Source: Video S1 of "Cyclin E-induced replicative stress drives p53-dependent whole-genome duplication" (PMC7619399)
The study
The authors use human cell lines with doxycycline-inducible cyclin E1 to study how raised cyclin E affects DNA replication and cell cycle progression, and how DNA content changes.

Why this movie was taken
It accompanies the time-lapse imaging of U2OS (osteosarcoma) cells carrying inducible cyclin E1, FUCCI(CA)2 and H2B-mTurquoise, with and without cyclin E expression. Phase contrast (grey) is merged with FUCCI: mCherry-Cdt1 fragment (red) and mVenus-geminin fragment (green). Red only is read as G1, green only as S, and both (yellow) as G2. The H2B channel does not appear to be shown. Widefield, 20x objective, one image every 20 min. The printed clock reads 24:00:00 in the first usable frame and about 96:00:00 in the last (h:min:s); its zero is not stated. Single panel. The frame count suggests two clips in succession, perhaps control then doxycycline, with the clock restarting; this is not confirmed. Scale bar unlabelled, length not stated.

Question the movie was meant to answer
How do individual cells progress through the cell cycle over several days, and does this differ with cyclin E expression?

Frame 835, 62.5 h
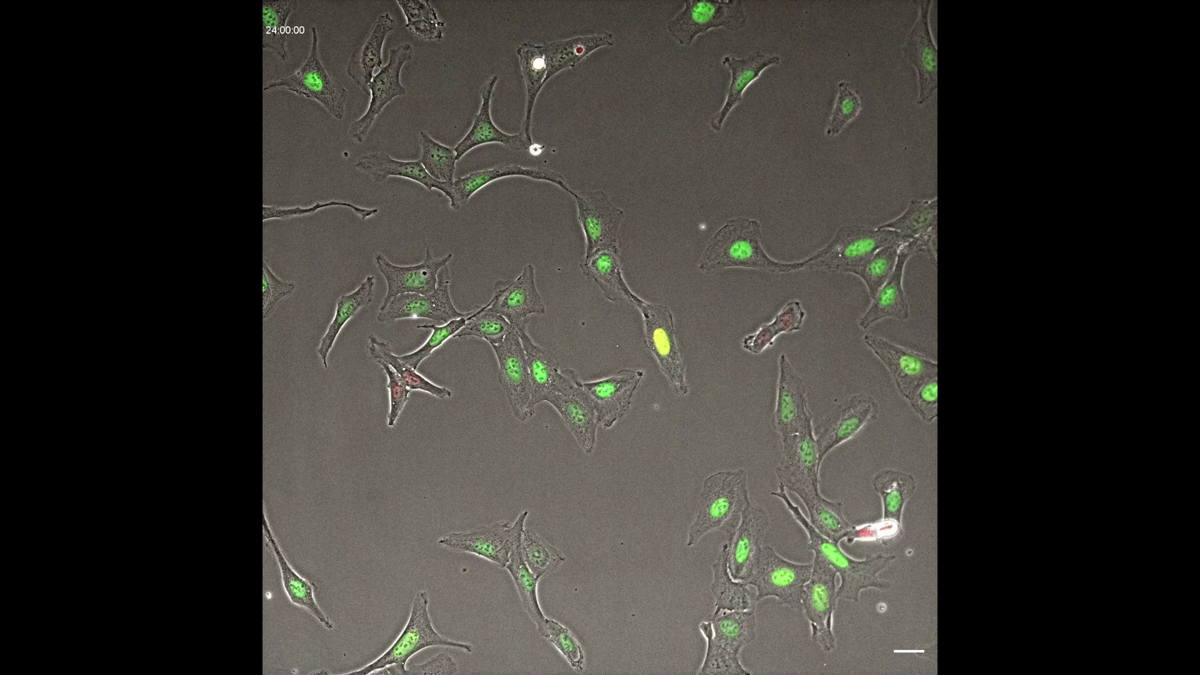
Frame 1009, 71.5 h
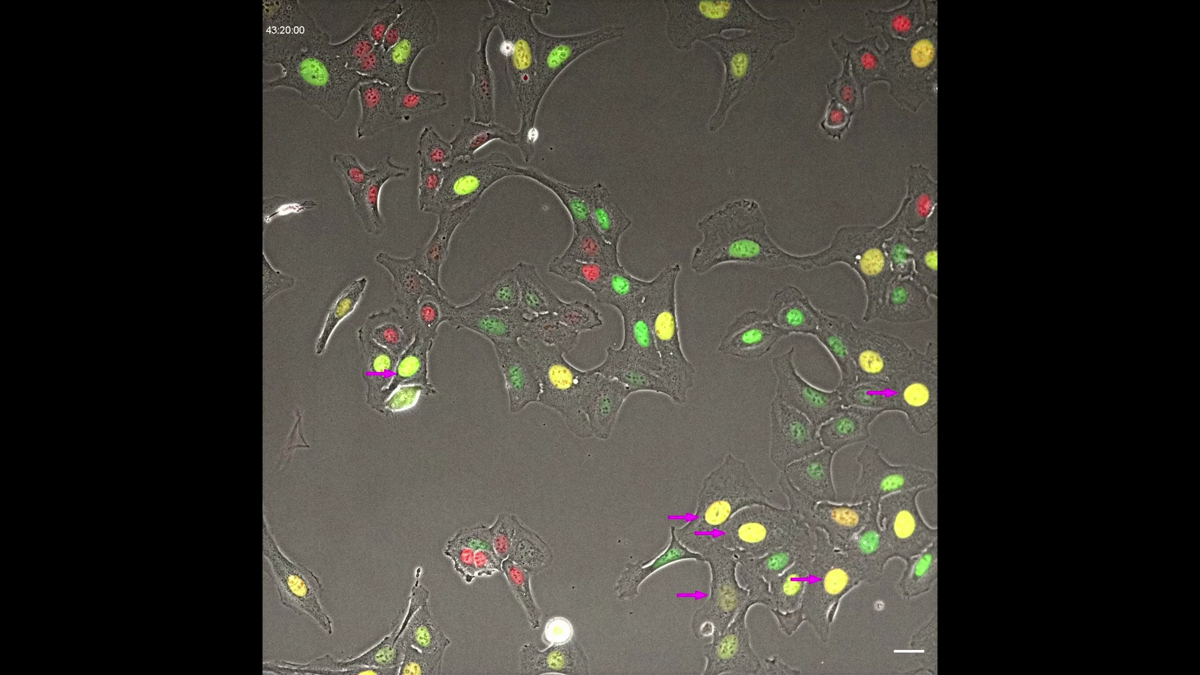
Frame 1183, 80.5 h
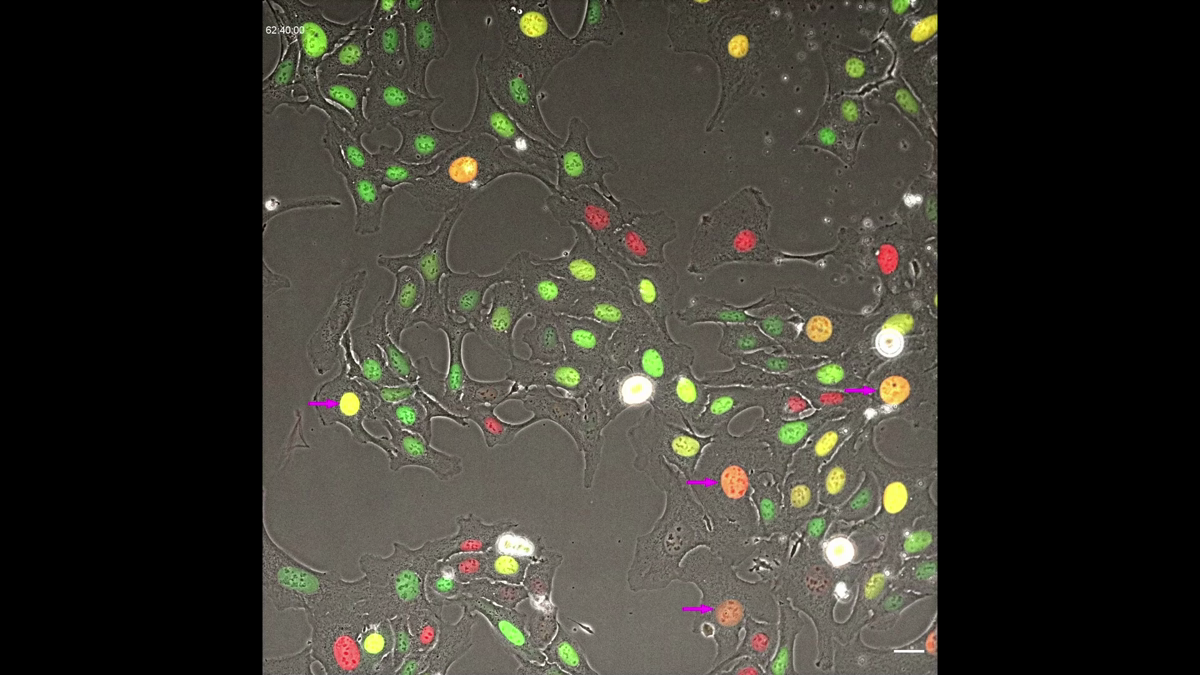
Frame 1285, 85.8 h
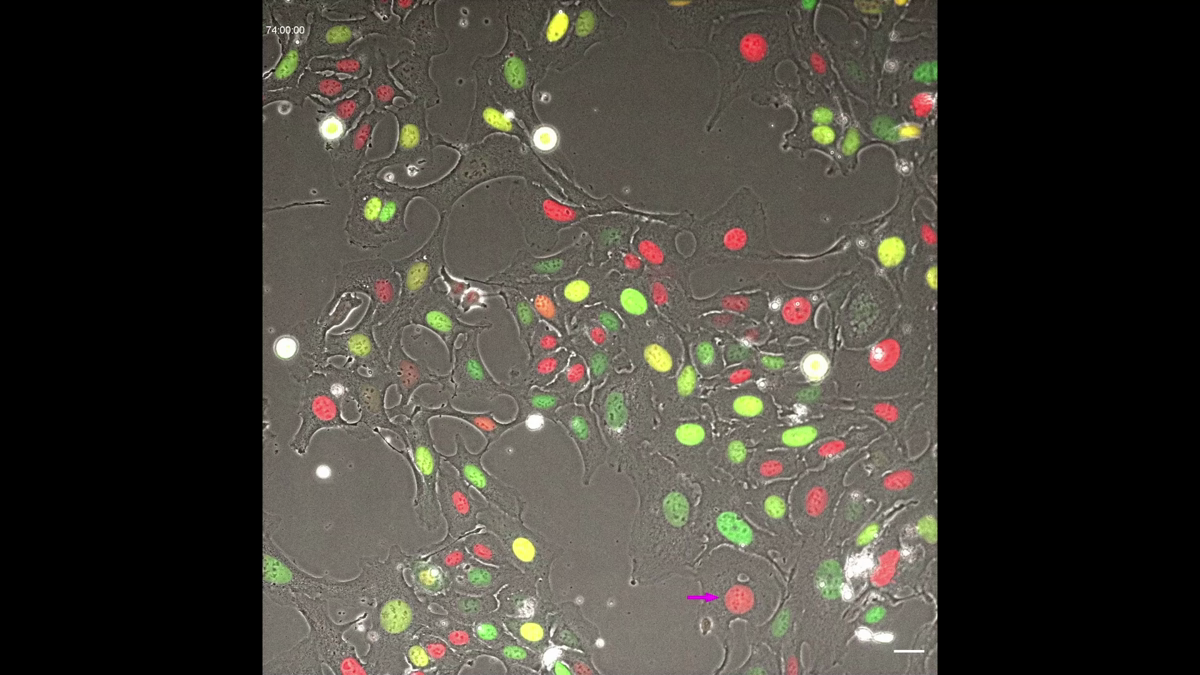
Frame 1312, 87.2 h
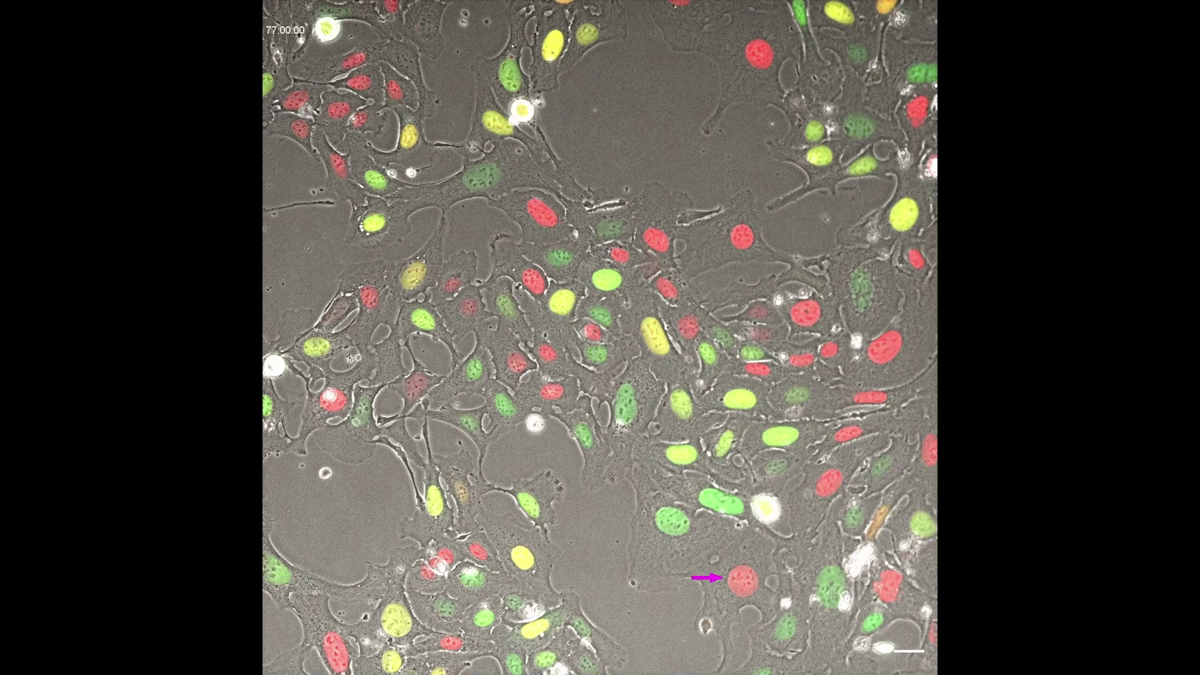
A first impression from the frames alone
A cell double-positive for about 33 h still enters mitosis, then appears to slip. This cell is double-positive at 29:40 and can be followed by position and growing size to 62:40, flat and undivided. By 65:00 it is round and filled with reporter. The round cell at this site, noted from 65:20, leaves one large irregular Cdt1-positive nucleus by 70:40, visible at 74:00 to 77:00. Several arrowed neighbours left comparable arrests without mitosis. A very long G2-like state is therefore not always a commitment to skipping mitosis. The cell kept enough cyclin B-CDK1 capacity to enter mitosis after more than a day and then failed there. What decides between flat exit and late, failing mitosis is unexplained; checkpoint adaptation or the truncated WIP1 of U2OS is a guess.

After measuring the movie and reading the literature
After 35-38 h in G2, a mitosis fails
One cancer cell making too much cyclin E waited about a day and a half in a G2-like state, still entered mitosis, stayed there about five hours, and came out with one misshapen nucleus and no visible second daughter.

What is missing comes first: the movie shows no chromosome channel, so slippage cannot be told from a failed anaphase, and nothing measures cyclin B, DNA content or WIP1. Nor was the fate of short-G2 cells measured for comparison. The long-G2 claim rests on one cell.

Cells with too much cyclin E suffer replication stress and stop in G2. The paper's message is that many then skip mitosis: geminin disappears while the cell stays flat. Does a very long arrest always end that way? In this cell it did not.

The large unarrowed nucleus at lower right was followed in every image from 24:00 to 64:40. Green at 24:00, it becomes double-positive at 26-30 h and stays so for 35-38 h while its area rises by about two thirds. At 64:40 the reporters spread into the cytoplasm, showing envelope breakdown; at 65:00 it is round. It stays round over four hours, blebs, loses all geminin within an hour, and respreads with one two-lobed, Cdt1-positive nucleus of pre-mitotic size. An arrowed neighbour turned red while flat, so both fates occur side by side.

Six long-rounded cells of the Dox clip were read. Four, including this one, left a single lobed or fragmented nucleus; one appears to have died; one gave two nuclei. Only three have a measured double-positive phase (38, about 19 and about 16 h); two left one nucleus and one died. Rounded tracks of at least three hours are 18 of 132 with Dox and 4 of 257 without, debris included. Similar exits appear in about 4 of 6 strips from aphidicolin-treated U2OS and 3 of 6 from RPE1 + Dox; untreated RPE1 has none of 73 rounded for two hours.

Against a tidy story: one control cell also seems to leave a single large nucleus, failed anaphases rise only from about 3% to 5-6% with Dox in the paper, and fast geminin loss with two lobes fits a bridged anaphase nearly as well as slippage. The cell also touched the image edge, though a lost daughter is unlikely.

The paper already reports mitotic entry after long G2 (13 +/- 9 h, Fig 2G) and plots failed anaphases (Fig S2J). Its text nevertheless says no slippage or cytokinesis defects were seen, beside a citation of this movie. That mismatch is the useful point. WIP1 truncation can let damaged G2 cells into mitosis elsewhere (PMC12316910); nothing here tests it. Tracking with H2B, relating G2 length to outcome, would settle frequency and form.

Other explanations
1. Anaphase with a bridge and failed or regressed cytokinesis: about 43%. For: two lobes, blebbing, fast geminin loss; the paper plots failed anaphases at about 3% control and 5-6% Dox (Fig S2J). Against: no furrow in any 20-min image, though a brief one could be missed.
2. Second daughter lost beyond the right edge: about 5%. For: the cell touches the edge at 68-70 h. Against: by 71:00 the cell is in view, no second red nucleus is seen, and nuclear area equals the G2 area. The bright lump beside it is reporter-negative.
3. A different cell at 65:00: below 1%; breakdown is seen in the tracked nucleus at 64:40.
4. Dying cell: unlikely; it respreads and later loses Cdt1 as at S-phase entry, though it leaves view soon after.
5. Truncated WIP1 or checkpoint adaptation sets the outcome: untested. Prolonged mitosis leaving a fragmented nucleus also occurs in RPE1 + Dox (3 of 6 strips); that line is usually taken as WIP1-normal (established knowledge), but G2 length was not measured there.
6. A failure rate unrelated to cyclin E: not excluded. A control cell round about 4 h appears to leave one large nucleus, and the control and Dox failed-anaphase bars are close. For a Dox effect: rounded tracks of at least 3 h are 18 of 132 against 4 of 257, or 13 of 122 against 4 of 255 with the first settings; both counts include debris and come from one field each.

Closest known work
PMC7619399 (source; opened) is the nearest: same cells, long G2 before mitosis, some failed anaphases; slippage denied. Left as new: one tracked case of a 35-38 h double-positive phase ending in prolonged, failed mitosis, and the mismatch between that sentence and its own movie.
PMC12316910 (opened, passages): G2 damage sends RPE1 cells from G2 to tetraploid G1; truncated WIP1 lets damaged cells enter mitosis, take about 50% longer and divide. Same fork; different damage source, far shorter mitosis, successful division.
PMC7098889 (abstract only): drug-induced slippage through weakened spindle checkpoint.
From memory, not found in searches and not opened: Keck et al. 2007, cyclin E overexpression impairing mitotic progression through Cdh1. If recalled correctly, failed mitosis under excess cyclin E is old in kind.

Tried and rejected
The reader's 33 h was revised to 35-38 h. Cell swap rejected by tracking. A pre-history for the edge cell was discarded: the tracker followed an orange neighbour. The micronucleated cell could not be tracked back and is visible only from about 48 h, so its G2 length is unknown. For the cell that gave two nuclei I earlier wrote 9-13 h round; only 9 h (46:40-55:20) is supported, since another round cell precedes it, and I cannot say whether its two nuclei are in one cell or two. A control object round about 25 h ends shrunken, probably dead, and is not counted as slippage. The first run on other movies returned nothing and was repeated. No slippage rate is claimed. Not run: outcome of short-G2 mitoses as a comparison, and nuclear size of normal daughters.

